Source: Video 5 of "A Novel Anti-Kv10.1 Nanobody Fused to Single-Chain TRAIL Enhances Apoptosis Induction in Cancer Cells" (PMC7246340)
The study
The authors fuse antibody fragments against the potassium channel Kv10.1 (a single-chain antibody, scFv62, or a nanobody, VHH-D9) to single-chain TRAIL, a ligand that can trigger apoptosis, and test these constructs on cultured human tumour cells.

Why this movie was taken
It belongs to a set of six of spheroids of Capan-1 human pancreatic cancer cells, alone or mixed with RLT-PSC stellate cells, untreated or given 3 ng/ml of a construct. By number this is the mixed spheroid with scFv62-scTRAIL. However, stellate cells should be red (mCherry) and no red is visible in the first and last frames, so it may be a Capan-1-only movie; cell mix and treatment are unsure. Green is a caspase-3/7 reagent that stains nuclear DNA once cleaved, reporting apoptosis. The methods state that cycloheximide (8.9 µM) accompanies construct treatment. Single panel, grey transmitted-light image with fluorescence overlay, IncuCyte imaging; printed clock day 0, 0:00 to day 1, 0:00 (24 h from onset of treatment). Scale bar 300 µm; field 1.70 x 1.27 mm.

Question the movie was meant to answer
Does caspase-3/7 signal appear in the spheroid over 24 h, and if so when and where, and does the spheroid's shape change?

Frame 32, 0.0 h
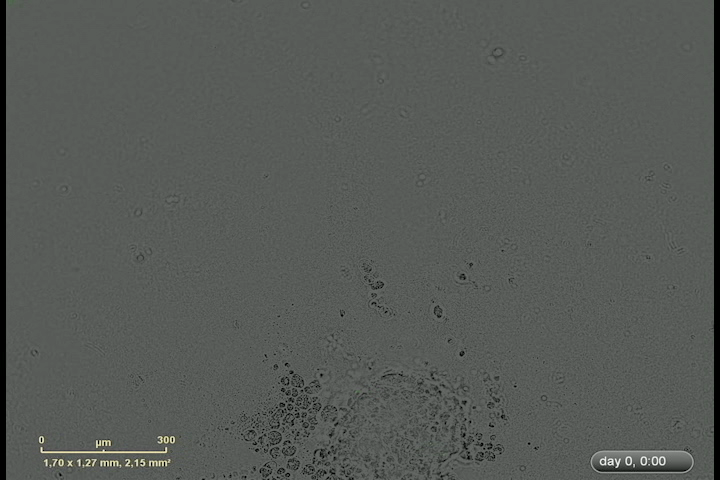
The system is a spheroid of Capan-1 pancreatic cancer cells held together by cell–cell adhesion, given 3 ng/ml VHH-D9-scTRAIL according to the movie's own title card. It very probably contains no stellate cells, because no mCherry shows here while the mixed spheroids of the same series shine strongly with it. The nanobody arm should bind Kv10.1 at the tumour cell surface and present TRAIL to death receptors there or on neighbouring cells, as shown for an earlier Kv10.1-targeted TRAIL fusion in prostate cancer cells (PMC3179451). From other work, clustered DR4/DR5 recruit FADD and activate caspase-8, which turns on caspase-3/7 directly or through Bid and mitochondria. Cycloheximide blocks synthesis of short-lived inhibitors such as c-FLIP, so it sensitises cells and may stress them by itself. The reporter stains nuclear DNA only after caspase-3/7 cleaves it, so it should mark cells committed to executing apoptosis.

At onset, the cells in view have essentially no executioner caspase activity: only one barely visible speck of signal lies near the spheroid margin, too faint to call a dying cell. The aggregate, roughly 350 µm across and cut off by the field edge, has a packed body with an uneven border. Rounded, granular cells and smaller fragments lie loosely beside it, mostly on one flank. These were probably never incorporated or were shed earlier; some may already be dead, since cells that died before the reagent arrived could remain unlabelled.

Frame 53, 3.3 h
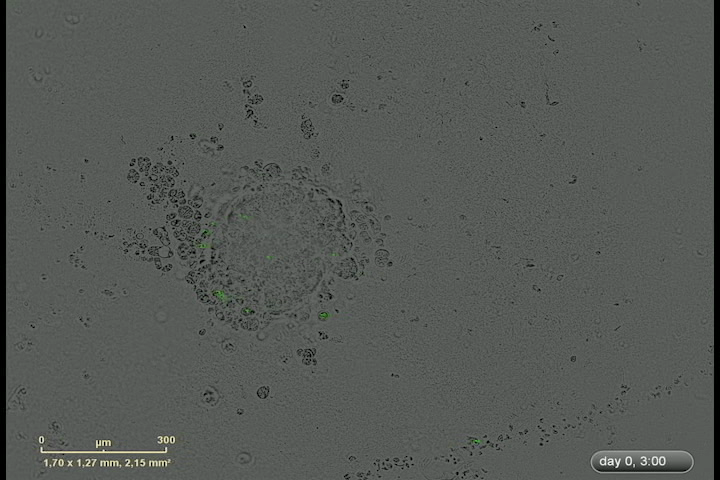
Executioner caspases are now switching on in a small, scattered minority of cells. Two or three cells at the margin carried reporter at 1 h by the clock, several by 2 h, and roughly eight to ten sites by 3 h, mostly on the flank bordered by loose cells. A few faint sites overlie the body, but in this projection they could be surface cells. TRAIL with cycloheximide can kill the first cells within an hour in monolayers (PMC4461398), so the construct could be responsible. Background turnover is at least as likely: an untreated Capan-1 spheroid of the same series carries several times more labelled area at 3 h. The marginal bias fits easier access for construct and reagent, or weaker survival support there.

The outer cells also seem to be loosening: by 3 h rounded, granular cells form a broader rim around a smoother core, although focus may contribute. Most of these cells are reporter-negative, so rounding may precede detectable caspase activity or reflect another stress. The spheroid did not migrate; the whole field shifted.

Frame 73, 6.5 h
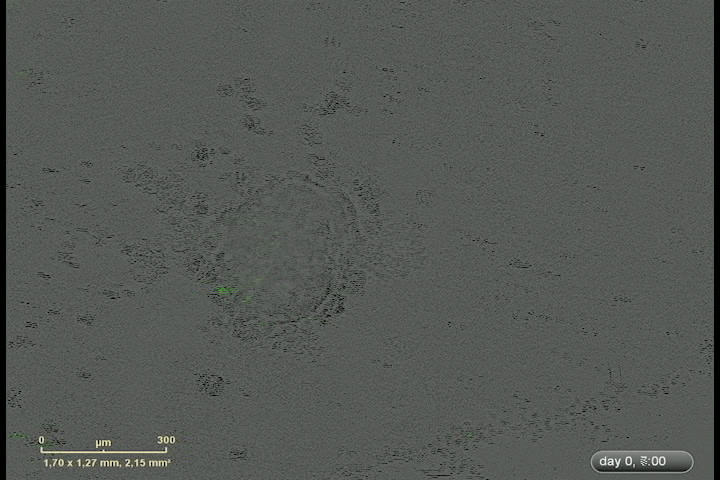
Executioner caspase activity remains limited to a scattered minority of cells, with no wave spreading through the spheroid. The eight to ten sites at 3 h by the clock were not sustained: signal fell to a minimum near 5 h, with only about one to three clear sites and a few fainter ones at 4 to 6 h, then a brighter focus appears at the lower left margin. This is less than in an untreated Capan-1 spheroid of the series at the same hours, so no construct effect can be read yet. Several sites persist faintly over the body, so the marginal bias I suggested is weaker now, although projection cannot separate surface from core. Some earlier marginal signals vanished, perhaps because dying cells detached, fragmented or left focus; that need not mean caspases switched off.

The spheroid keeps its rounded body and approximate size, so adhesion among most cells probably still holds. Rounded cells and a finely granular patch now lie beside the right flank, consistent with shedding or local breakdown, but focus also softened, and a similar patch forms beside the untreated spheroid. The current frame blends 6 h and 7 h, so its finer cell changes cannot be judged.

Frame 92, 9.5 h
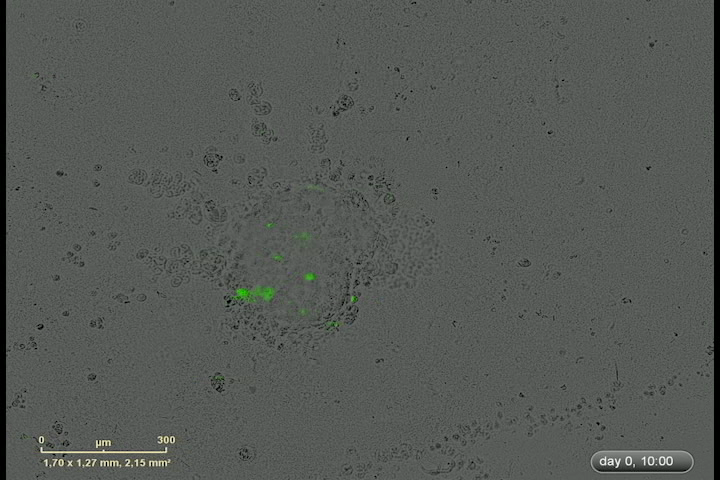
More cells now have active executioner caspases, and the strongest activity is clustered. The focus at the lower left margin persisted from 7 h by the clock, gained a second lobe on its inner side by 8 h, and was brighter and broader by 10 h. This probably means several adjoining cells crossed their thresholds, through shared exposure to ligand or similar sensitivity, although reporter building up in the same nuclei, or DNA released as they fragment, could also contribute.

Elsewhere activation stays piecemeal: about four or five sites overlie the body at 10 h, one newly bright, with a few more along the margin. Weak body sites came and went between 8 and 9 h, so focus affects the count, and surface and deep cells still cannot be separated. Most loose rounded cells remain reporter-negative, so detachment alone does not predict caspase activity.

The spheroid keeps its size and cohesion. Its upper border looks less crisp at 10 h, possibly early loosening, but defocus could do the same.

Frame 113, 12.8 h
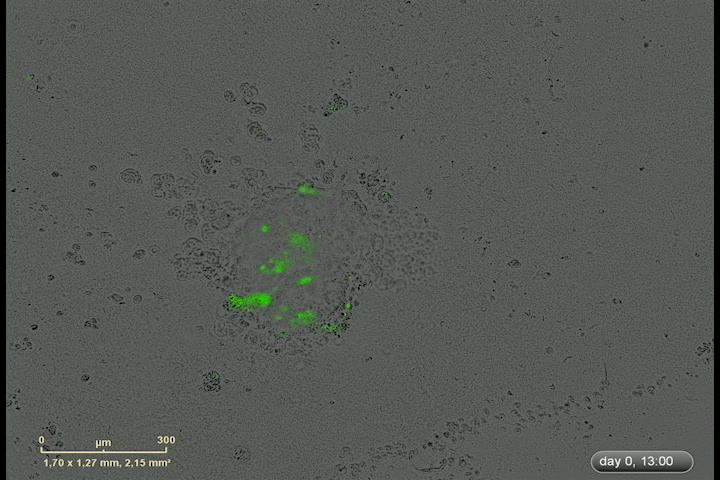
Executioner caspase activation is now building steadily within the spheroid, mostly as growing patches around existing foci rather than as a front moving inward. By 11 h on the clock, the lower body site had broadened and the upper margin had brightened; two central sites then enlarged through 12 and 13 h, while the lower left cluster's lobes joined. These patches are too broad for single intact nuclei, so several adjoining cells have probably crossed their thresholds, although blurred light from deeper nuclei and spreading DNA fragments could exaggerate this.

Signal over the body now clearly exceeds that at the rim, further weakening the early marginal bias. Construct penetration or stress in deeper cells could explain this, but projection still leaves surface cells possible. One bright site near the upper margin appeared at 11 h and was gone by 13 h, consistent with a dying cell shed or lost from focus.

The spheroid remains rounded and similar in size, so activation has not yet been accompanied by collapse. Most loose cells still lack clear reporter.

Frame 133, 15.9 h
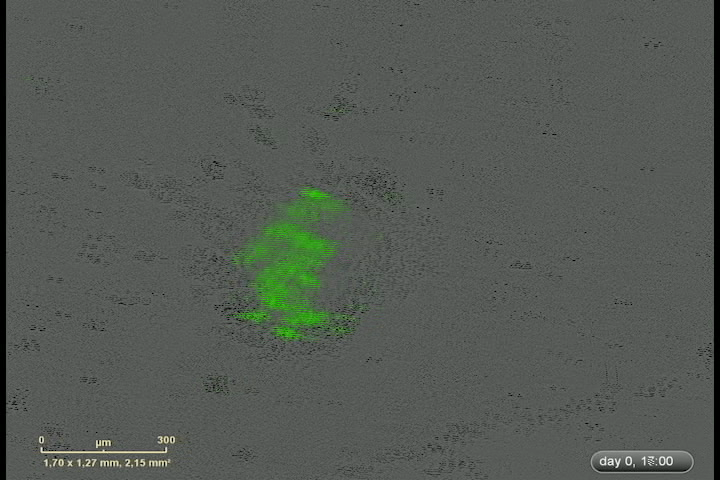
Executioner caspase activation has changed from scattered patches to recruitment across much of the spheroid, and it is accelerating. Growth was modest to 14 h by the clock, clearer by 15 h, and steepest by 16 h, when the central patches merged with new signal toward the left margin and below the upper margin. The labelled area passes that of an untreated Capan-1 spheroid only from about 15 h, so this is the first behaviour that points to treatment, although cycloheximide toxicity alone remains possible. Many cells are crossing their thresholds close together, and late. c-FLIP is short-lived (PMC4789638) and should be depleted well before this, so its loss alone probably does not set the timing; slow construct penetration, slow build-up of caspase-8 activity at a low dose, or loss of longer-lived inhibitors could. Reporter build-up in nuclei already labelled could steepen the rise.

Activation is lopsided: by 16 h roughly half of the left of the body is labelled, against about a seventh of the right, which argues against simple inward penetration from all sides. Local sensitivity, uneven access or depth could explain this. The lower left lobes, which I described as joined, separated again by 15 h, so they probably were distinct cell groups.

The spheroid keeps its outline through 16 h, so caspase activation still precedes any collapse. The current frame interleaves two time points, which exaggerates the merging.

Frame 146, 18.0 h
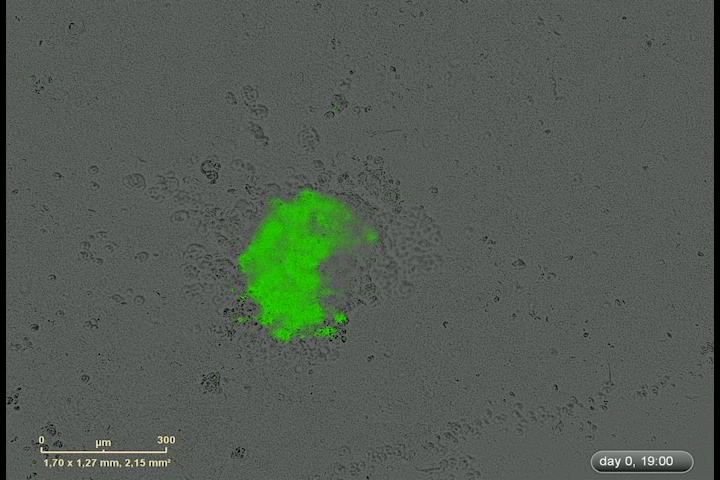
Executioner caspase activation is now filling in the left of the spheroid and extending across its upper right, with the largest rise in total reporter between 18 and 19 h by the clock. About three quarters of the left of the body was already labelled at 17 h, with negative gaps between the active groups; by 19 h the gaps had filled into a nearly continuous crescent. The labelled outline grows by about as much each hour as it did just before, so the jump at 19 h comes largely from brightening within it. New cells probably activated between and beneath those already dying, while reporter accumulation and blurred light from deeper nuclei probably add to it; near-saturation hides single cells. Late, near-synchronous crossing could reflect a shared loss of inhibitors or sensitising by dying neighbours, which this movie cannot separate.

Most of the new area lies along the upper body, toward a small right-hand site that brightened from 17 h, while most of the lower right remains negative. Lopsidedness therefore persists, though less strongly than before.

The outer lower left lobe faded by 18 h, leaving dark granular material, consistent with its dying cells fragmenting or detaching. Elsewhere the body keeps its outline, and most loose cells remain reporter-negative.

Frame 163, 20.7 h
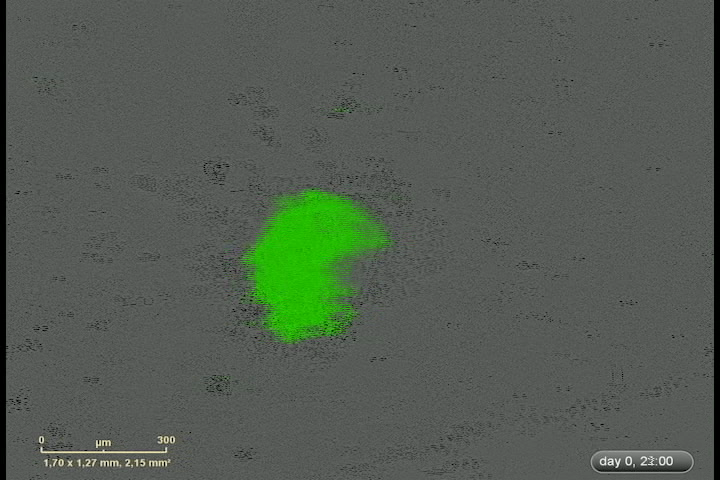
Executioner caspase activation is still recruiting cells, but now mainly at the edges of the labelled crescent, and its outline expands less than in the 18 to 19 h step. By 20 h on the clock the upper arm had joined the small right-hand site, and by 21 h its gaps had largely filled while new signal reached into the lower right. Most sensitive cells on the left have probably already crossed threshold; saturation would hide further activation or reporter build-up there.

A shrinking pocket on the inner right remains largely negative. Its cells may have fewer death receptors, more residual XIAP or less construct exposure, or may be dying without caspases; this movie cannot tell.

The labelled lower margin is ragged and granular by 21 h, consistent with apoptotic fragmentation, yet the body has not collapsed. Most loose cells remain negative, though a clump above the spheroid keeps weak signal. The current frame interleaves two time points, so its apparent further spread is uncertain.

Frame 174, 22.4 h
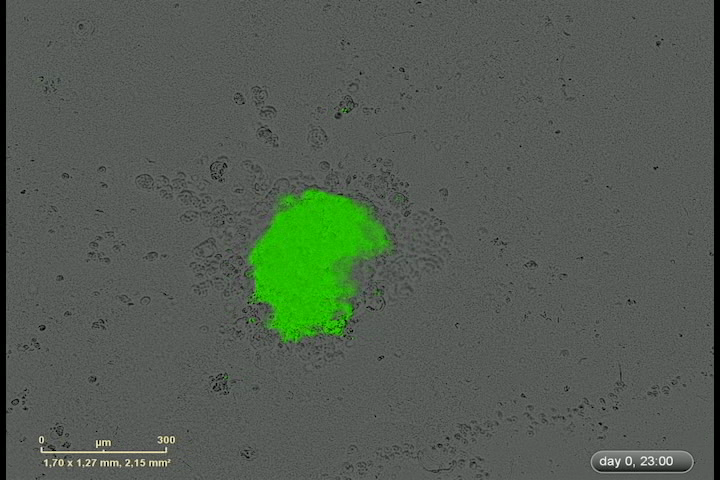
Executioner caspase activation is approaching a plateau. Between 22 and 23 h by the clock, the labelled crescent gains only a little at its inner edge, where the gap in the right-hand arm partly fills and the negative pocket narrows slightly. Most sensitive cells have therefore probably crossed their thresholds, although saturation hides any further rise inside. The wider spread I flagged as uncertain at 20.7 h came mostly from interleaving of shifted fields.

The pocket and the loosely packed cells on the right flank still lack strong reporter, so some cells remain resistant, slower to activate or already dead without caspases. A large, clear-bodied rounded cell or blister becomes evident beside the lower right margin, with a faint reporter spot next to it. It might be a swelling cell in secondary necrosis, but focus could have revealed it.

The lower margin remains ragged with small labelled pieces beside it, consistent with apoptotic fragmentation, while the bulk still holds together. Caspase execution has thus outpaced physical disassembly.

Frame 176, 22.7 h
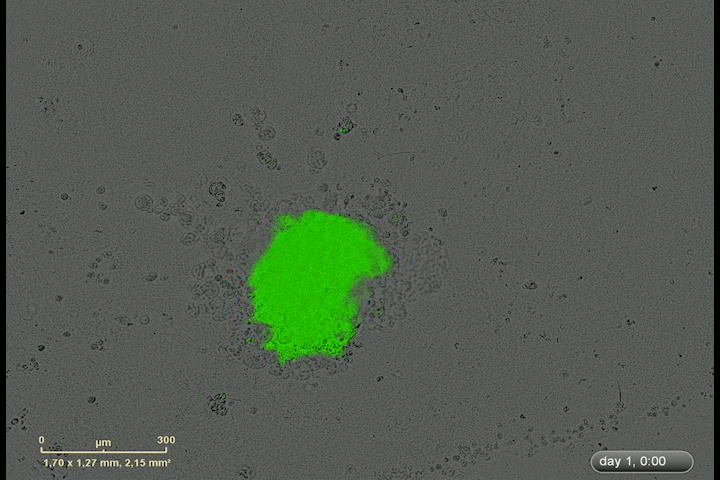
Executioner caspase activation is still recruiting cells at 24 h by the clock, so the plateau I suggested has not been reached. The labelled area grows by about 4% in this last hour, a little more than in each of the two hours before, although the signal is saturated over most of its extent and a small change of focus could contribute. The remaining faint gap in the right-hand arm has nearly filled, and the signal takes a clear bite from the inner pocket, so the lower right of the body goes from about half to nearly three fifths labelled. The left and upper limits barely change. What stays negative is now the outer lower right and the loosely packed cells beyond it; whether those cells are resistant, slow or already dead remains unresolved.

Dark granules now stud more of the labelled lower margin, consistent with continuing apoptotic fragmentation, although focus may contribute. The clear-bodied blister is no longer distinct, leaving a granular patch with faint reporter. It may have ruptured, but a focus change is equally possible, so my secondary necrosis suggestion stays weak.

The labelled mass remains cohesive, so widespread caspase activation has preceded any gross collapse. An untreated Capan-1 spheroid of the same series stays patchy at 24 h, with roughly a sixth of its body labelled against about four fifths here. The late wave is therefore probably due to treatment, but cycloheximide alone was not filmed, so its share cannot be separated.

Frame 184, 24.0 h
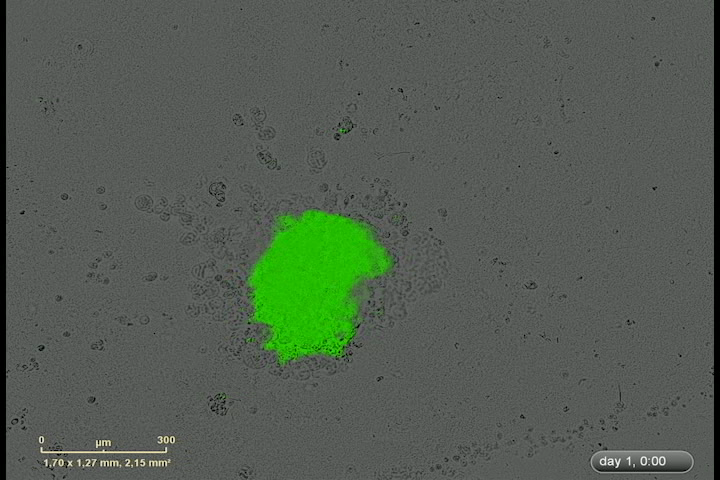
The spheroid shows no change here because the clock stays at day 1, 0:00: this is the 24 h image held, so no further biological time passes. The stillness is no evidence for a plateau; the labelled area was still growing slowly between 23 and 24 h, and saturation could hide further activation within the labelled mass.

The endpoint is a cohesive body in which most cells, outside the lower right, probably executed caspase-3/7-dependent apoptosis; reporter overlies about four fifths of the body in projection. Scattered early deaths, no more than in an untreated Capan-1 spheroid, gave way to rapid recruitment from about 15 to 19 h, then slower spread at the edges. The labelled lower margin is granular and ragged, yet the mass has not collapsed, probably because residual adhesion and matrix hold dying cells together. Loose cells and the outer right flank remain mostly reporter-negative, which does not prove that they are alive. No mCherry appears at any time, as expected for a spheroid of Capan-1 cells alone.

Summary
In this system, a Capan-1 spheroid receives 3 ng/ml VHH-D9-scTRAIL, as its title card states. TRAIL death receptors on the cancer cells can activate caspase-8, which switches on caspase-3/7 directly or through mitochondria; cycloheximide removes short-lived inhibitors such as c-FLIP. The reporter marks nuclear DNA only after executioner caspases cleave it.

At 0 h on the clock, the visible part of the spheroid had essentially no caspase activity. A few scattered cells activated from 1 to 3 h, the signal dipped near 5 h, and sparse, piecemeal death followed to about 8 h. This was less than in an untreated Capan-1 spheroid of the same series. By 10 h the strongest activity was clustered at the lower left, and patches over the body grew through 14 h. Recruitment then accelerated: the labelled area grew fastest between 15 and 16 h and total signal between 18 and 19 h, forming a nearly continuous crescent. Spread slowed but had not stopped at 24 h, and saturation hides later changes within the mass. The labelled share of the body in projection rose from roughly a seventh at 14 h to two thirds at 19 h and four fifths at 24 h. The body stayed cohesive, while its labelled lower margin became ragged and granular. The outer lower right and most loose cells remained reporter-negative.

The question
Caspase-3/7 signal clearly appears: sparse by 3 h, clustered at 10 h, rapidly expanding from 15 to 19 h and covering most of the body by 23 to 24 h. It grew from several separate foci, not from one front, and filled the left before the upper right. The 10 h and 23 h frames show this best, with the blended frame near 16 h showing the transition.

The spheroid's shape is answered only partly. It kept its approximate size and cohesion, but its lower margin became ragged, and saturated signal, focus and the cut-off first frame limit comparison.

The untreated Capan-1 spheroid stayed patchy, with about a sixth of its body labelled at 24 h, and a Capan-1 spheroid given scFv62-scTRAIL showed a similar late wave a few hours later. The wave is therefore probably due to treatment, but each condition is one spheroid, and cycloheximide alone was not filmed. No mCherry appears, as expected without stellate cells.

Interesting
First, activation was lopsided: at 16 h about half of the left of the body was labelled against a seventh of the right, and the outer lower right still lacked strong reporter at 24 h. These cells may be resistant, slow, poorly exposed or already dead. In other spheroids, layers of TRAIL-resistant cells without death receptors surround sensitive ones (PMC7560834), but a one-sided pattern is not explained by that alone. Confocal imaging with a viability dye, labelled construct and DR4/DR5 staining would separate these options.

Second, most loose, rounded cells stayed reporter-negative although they should be easily reached by construct and reagent, and although many loose cells beside the untreated spheroid did carry reporter. They may have died before the reagent arrived, be dying without caspases, or be resistant. I am moderately sure of the pattern, unsure of the reason. Propidium iodide from the start, with and without a caspase inhibitor, would test it.

Third, rapid recruitment came late. In monolayers, TRAIL with cycloheximide triggers the mitochondrial step between about 40 min and 8 to 12 h (PMC4461398), and Capan-1 cells are highly TRAIL-sensitive in culture (PMC2394395). Loss of c-FLIP alone should act sooner, so the low dose, slow penetration, longer-lived inhibitors or sensitising by dying neighbours may set the delay; reporter build-up may exaggerate the speed. Confidence in local signalling is low. Single-cell caspase FRET imaging, with cycloheximide alone, construct alone and TRAIL blockade after onset, would distinguish these.

